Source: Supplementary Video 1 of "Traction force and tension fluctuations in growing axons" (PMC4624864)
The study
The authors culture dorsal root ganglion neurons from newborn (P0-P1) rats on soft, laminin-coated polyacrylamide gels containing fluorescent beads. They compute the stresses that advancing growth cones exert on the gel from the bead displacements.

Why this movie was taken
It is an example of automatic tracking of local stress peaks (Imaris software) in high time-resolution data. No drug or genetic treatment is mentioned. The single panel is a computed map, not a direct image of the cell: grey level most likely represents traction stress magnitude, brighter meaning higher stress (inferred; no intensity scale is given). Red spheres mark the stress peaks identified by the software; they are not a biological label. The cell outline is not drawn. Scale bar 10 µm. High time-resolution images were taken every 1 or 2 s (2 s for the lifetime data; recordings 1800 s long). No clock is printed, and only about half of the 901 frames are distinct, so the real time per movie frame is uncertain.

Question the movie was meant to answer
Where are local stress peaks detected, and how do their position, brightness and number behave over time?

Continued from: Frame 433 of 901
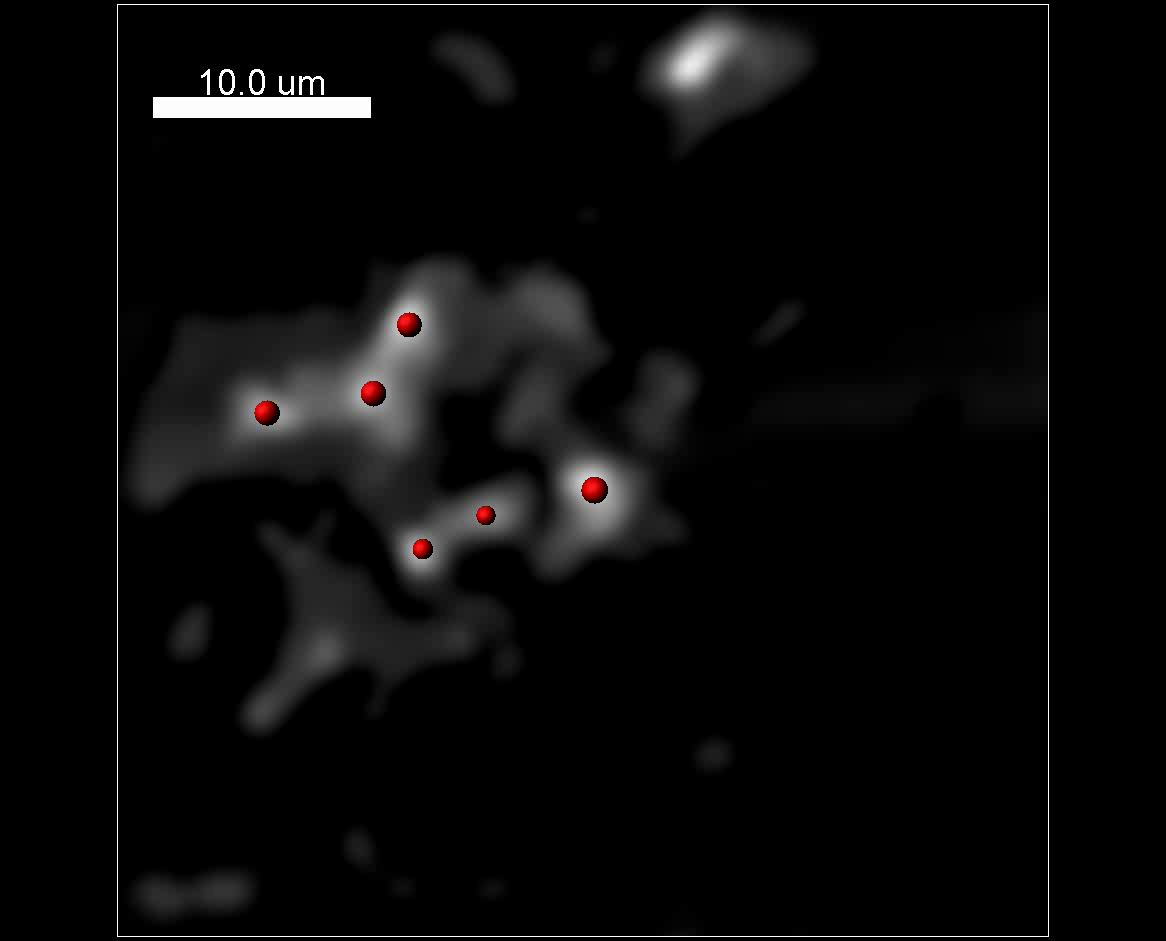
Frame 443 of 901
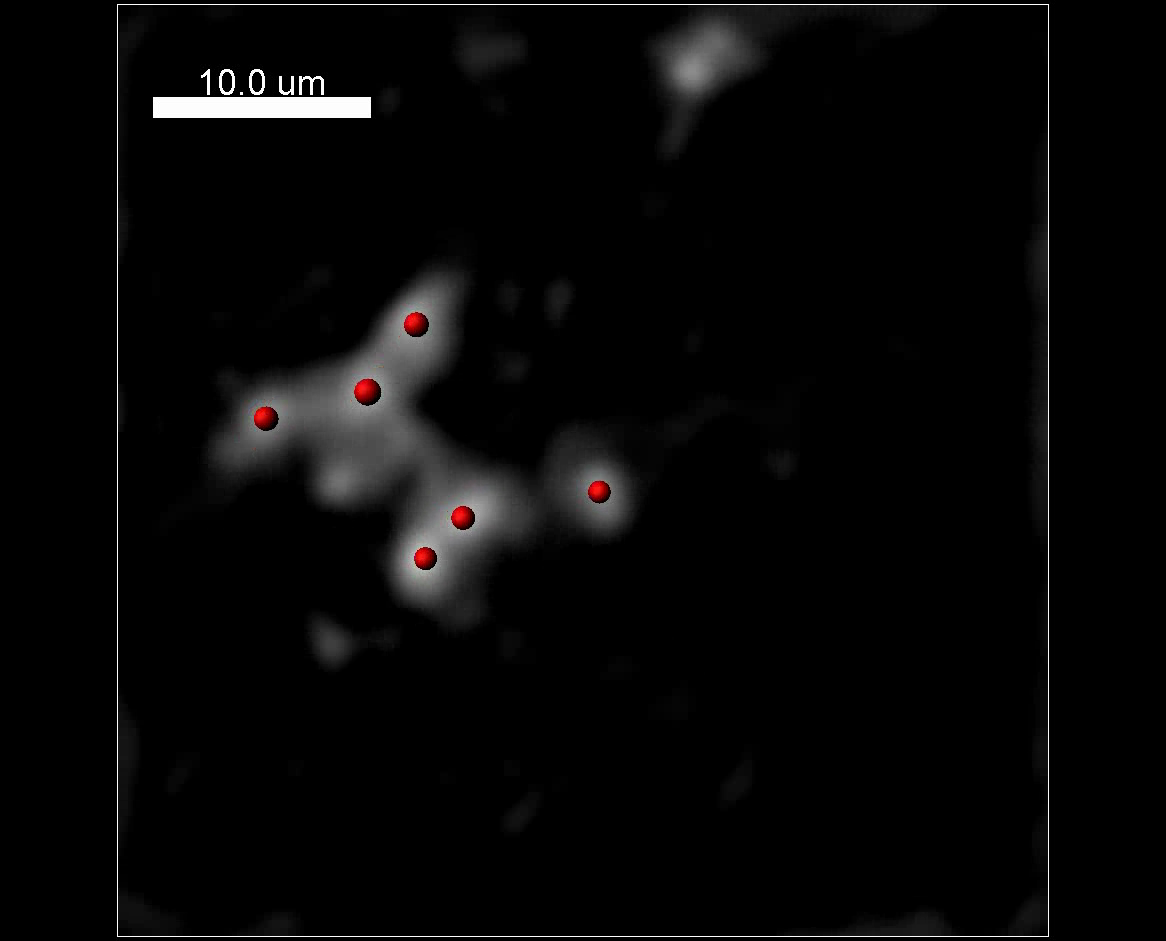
The growth cone is shifting load from its focus on the former anchor's side to the adhesions in its centre. That focus starts as its strongest site, then fluctuates and ends smaller and dimmer. The central pair starts weak and builds until both peaks outshine it. Within one map rescaling cannot reverse that ranking, so the change is relative and real. All but one of the marked peaks move less than about 0.5 µm, which suggests clutches strengthening or slipping in place. The exception is one central peak, which shifts about 1 µm toward its partner late on, perhaps because their stress fields are merging.

Low stress now bridges the central pair and the multi-lobed cluster, and an unmarked lobe appears about 4.5 µm from the cluster's inner peak and persists. Both probably reflect clutches engaging between established sites, though blurring of neighbouring peaks could also produce the bridge.

The distant patch weakens but stays in place, still of unknown origin. The diffuse stress comes and goes, then largely clears, so most of it was probably noise.

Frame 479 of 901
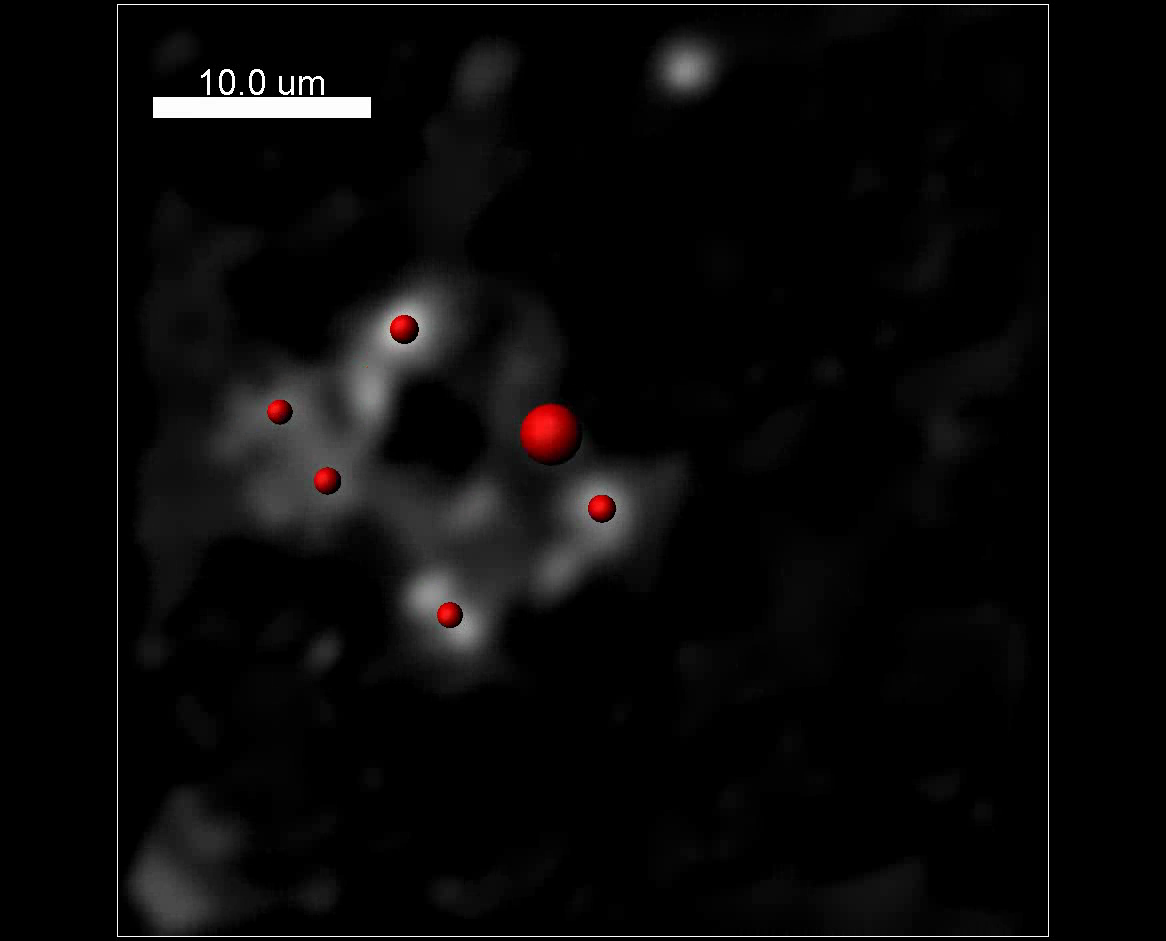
The growth cone is shifting its strongest pull away from the central pair to sites around a low-stress middle. The pair first broadens into one patch, which extends away from the multi-lobed cluster. The marker then jumps about 2 µm toward the patch's far end, where a lobe was already loaded, and wavers within about 1 µm there while the original pair weakens. This favours reinforcement of existing clutches there over one adhesion sliding; actin drive at the older sites probably fell or their clutches slipped.

The focus on the former anchor's side regains dominance midway, then dims and gains a weaker lobe nearby, having moved under 1 µm. The cluster's most persistent inner peak ends as one of the strongest sites, while the outer peak fades into diffuse stress. The lobe beside the inner peak stays bright without a marker.

The large sphere lies where a small focus flared, carried an ordinary marker and then faded, so it more likely marks an adhesion that has just lost load than a separate peak. The distant patch persists, sometimes rivalling the main peaks, which makes random noise unlikely, but its origin remains unknown.

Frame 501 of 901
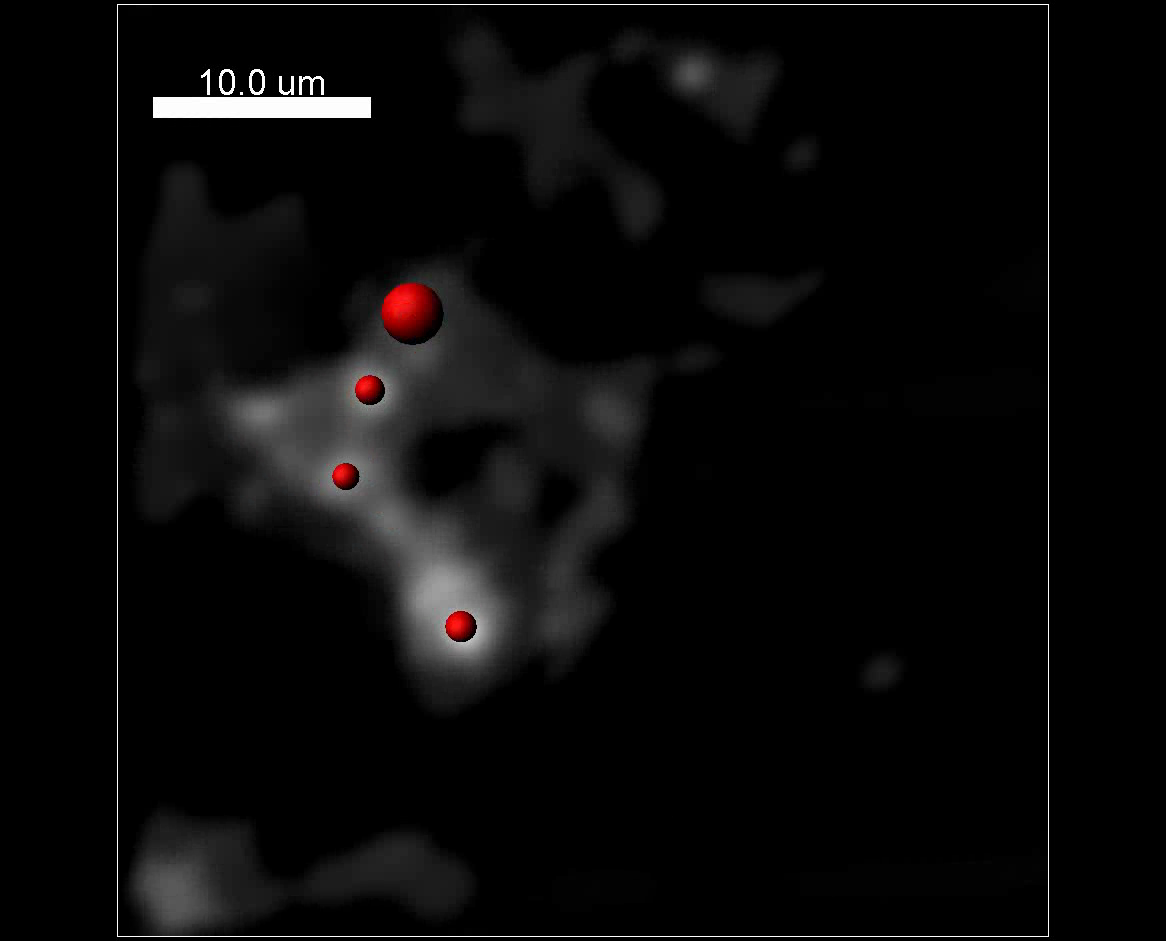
The growth cone is concentrating its pull on one side while its grip on the former anchor's side fails. The site at the far end of the old central patch, at first roughly matched by the cluster's inner peak, becomes dominant and stays so, ending less than 1 µm from where it started. It resolves into two bright lobes about 2.5 µm apart, which suggests neighbouring adhesions loaded together. It briefly loses its marker while still brightest, so this is a tracking gap rather than release.

The inner peak stays strong, then drops abruptly; its neighbouring lobe, about 3.3 µm away, gains a marker and overtakes it almost without moving. Clutches at the peak probably slipped while those at the lobe held, a relative change that rescaling cannot produce. The former-anchor focus instead fades in fluctuating steps into diffuse stress.

Late on, a lobe at the cluster's end nearest the dominant site, bright earlier without a steady marker, is marked continuously, and a ridge joins it to that site; weaker stress also sharpens on the cluster's other side. These could be newly engaged clutches or, for the ridge, blurred stress. The distant patch dims.

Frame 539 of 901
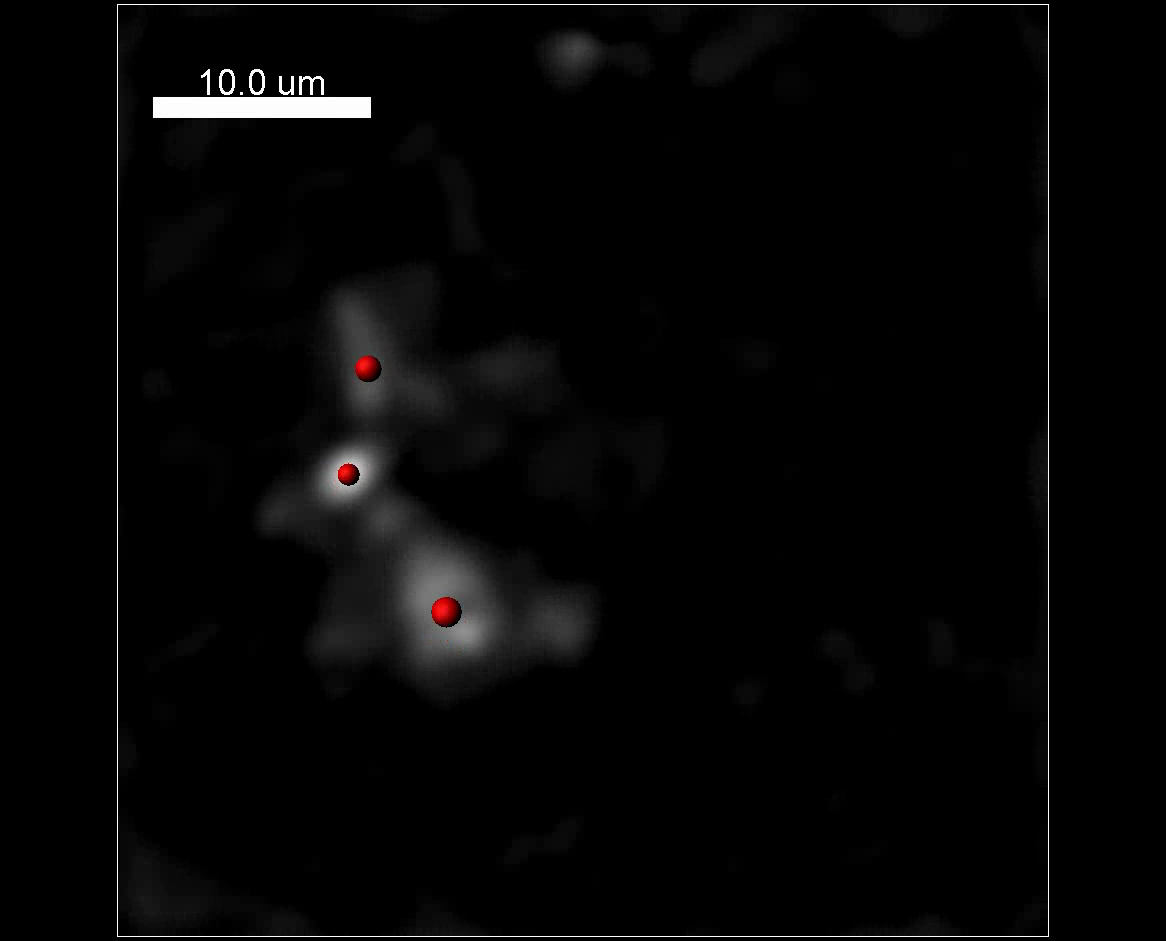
The growth cone has shifted its strongest pull from the two-lobed site to the cluster's nearest marked site, about 8 µm away. For most of the interval the two-lobed site stays dominant while its rival fluctuates and nearly fades. The rival then rebounds within a few frames into a compact focus that first matches and finally outshines it. The rebound is almost in place, so clutches probably re-engaged on a retained adhesion. Motor-clutch models predict such cycles of loading and failure, though a local surge in actin pull would look similar. The relative reversal is real, but rescaling leaves the older site's absolute loss uncertain.

The older site's marker shifts nearly 1 µm, yet both lobes remain in place, so this is probably a tracking shift rather than adhesion sliding. Within the ridge joining the two sites, a weak focus persists even as the ridge fades, favouring engaged clutches there over blur. The stress that had sharpened on the cluster's other side disappears, so that grip, if real, was brief.

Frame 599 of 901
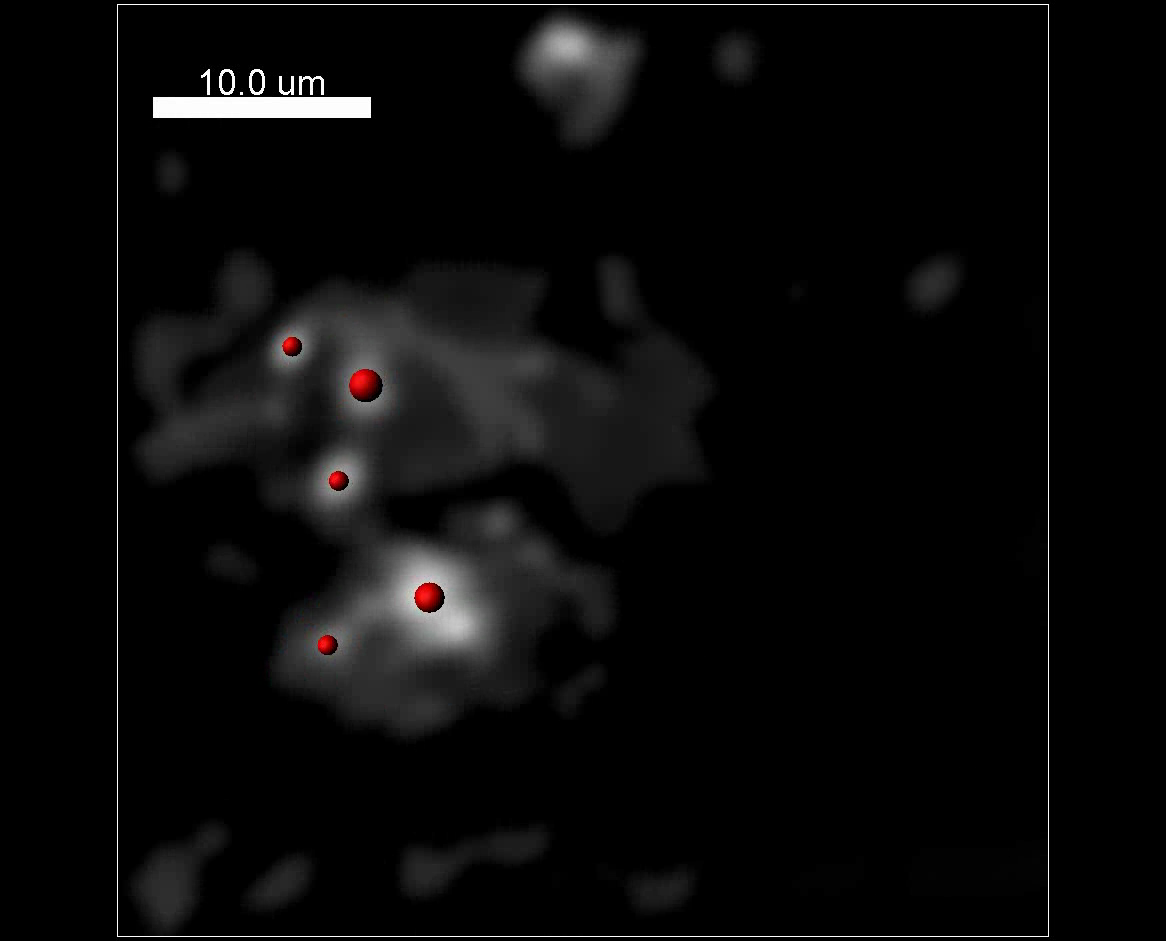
The growth cone has returned its strongest pull from the compact cluster focus to the two-lobed site, so the earlier takeover was temporary. The focus leads for about the first half, then dims while the two lobes strengthen, matching and then outshining it. Each stays roughly in place, which fits clutches slipping and re-engaging on retained adhesions; a change in local actin pull could do the same. Both lobes briefly carry separate markers about 2.3 µm apart, supporting two neighbouring adhesions.

About 5 µm away, faint stress builds into a marked peak that strengthens, then weakens, without much movement. This suggests temporary loading of an existing weak adhesion. The cluster's third peak dissolves into diffuse stress, then reappears within 1 µm, beside a new small peak too recent to interpret.

The distant patch brightens progressively, comes to rival or exceed every marked site, then broadens and dims. That makes random noise still less likely, and its missing marker means the peak count omits strong signal, though its source remains unknown.

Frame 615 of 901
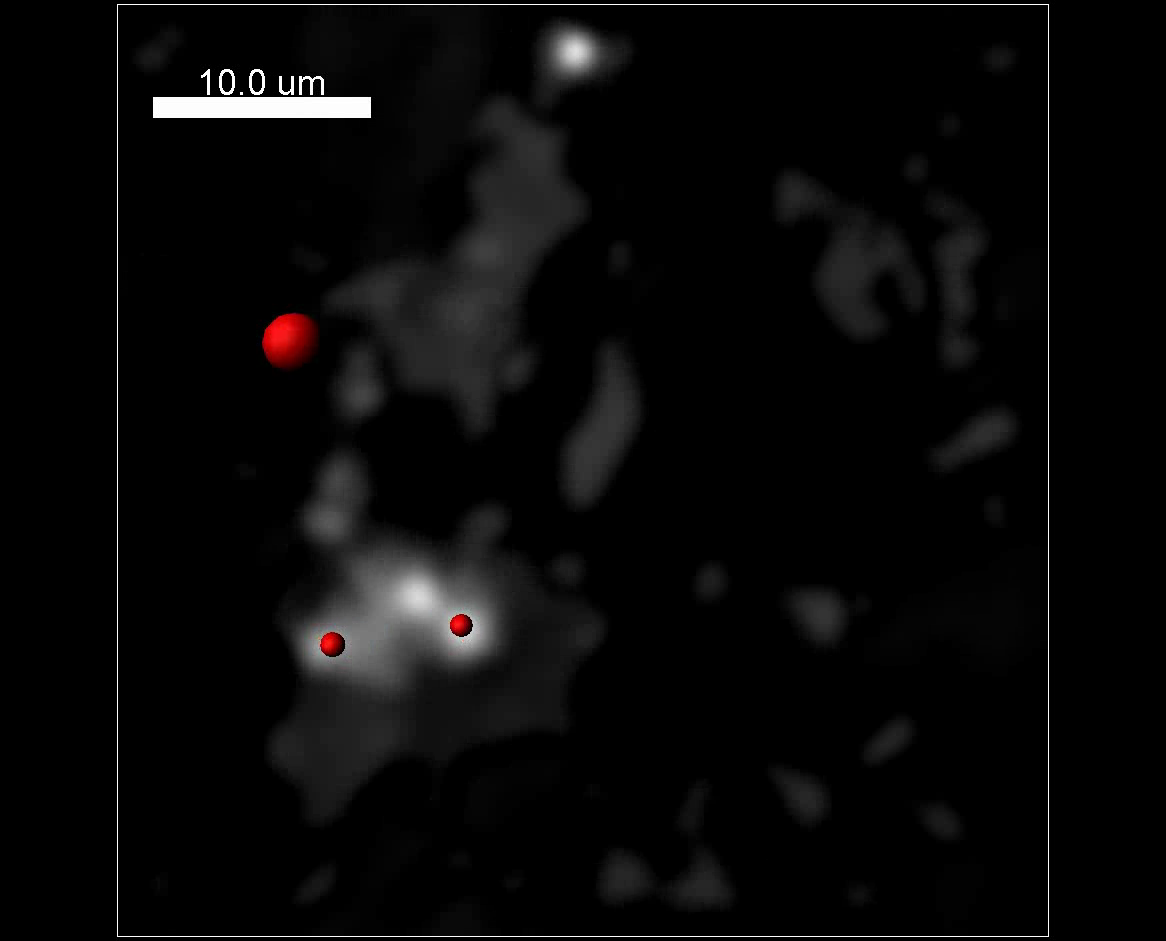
The growth cone is gathering its pull onto the two-lobed site and the flank peak about 4–6 µm away, while its grip in the cluster fails. The cluster's third peak goes first, then the compact focus drops, briefly recovers and fades to weak stress within about 1–2 µm. The small new peak holds to within about 0.5 µm for most of the interval, then vanishes. This staggered loss suggests clutches slipping site by site rather than one uniform fall in myosin pull, though reduced actin drive on that side is also possible.

The flank peak briefly drops out, then returns in place and strengthens, probably as clutches re-engage on a retained adhesion. Both lobes persist as the marker settles on one.

Large spheres appear at these sites just as their stress falls, and two give way to ordinary markers again when stress returns. That is what software gap-filling would produce, so the spheres are weak evidence of traction.

The distant patch carries a small marker on its inner flank for a few frames, then dims and sharpens into an unmarked focus rivalling the main peaks, its source still unknown.

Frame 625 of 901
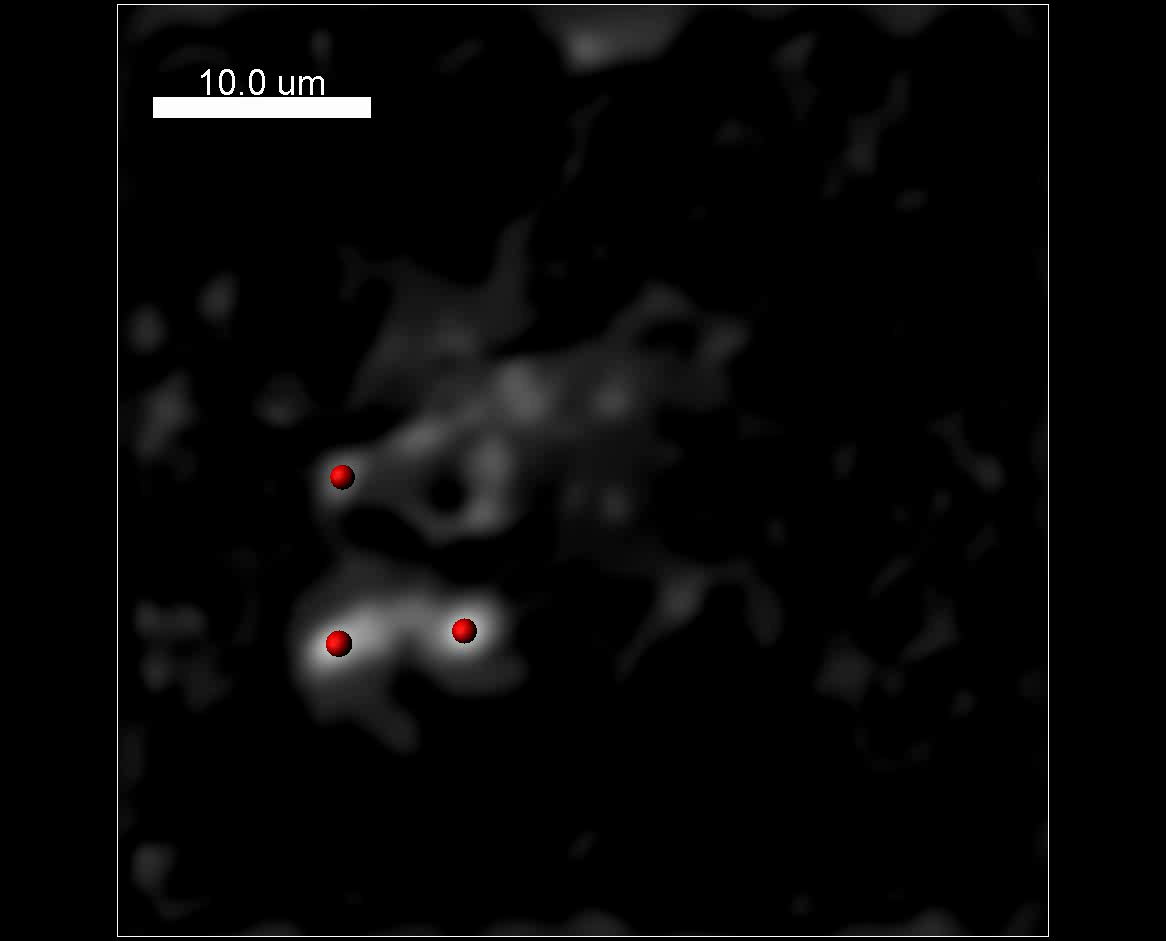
The growth cone is consolidating its strongest pull at two separate sites while load rebuilds on the cluster's side. The unmarked lobe of the two-lobed site, among the brightest at first, fades into a low bridge within a few movie frames. The marked lobe and the flank peak, about 6 µm apart, each hold within about 0.5 µm and end similarly bright. Loss of one lobe beside a persistent partner supports neighbouring adhesions that can slip independently, though a local drop in actin pull is also possible.

About 7.5 µm from the flank peak, weak stress left near the former compact focus strengthens almost in place and gains a marker. Clutches there probably re-engaged on a retained adhesion. A weak lobe farther inward also persists, but the web of low stress around it is too recent to interpret.

The small peak on the cluster's far side flickers back as a faint focus with an ordinary marker between two large spheres, then is gone. Its last clutches may have caught briefly, and the spheres on either side again look like gap-filling. The distant patch splits into two foci, then dims abruptly; it lies near the map's edge, so a calculation artefact remains possible.

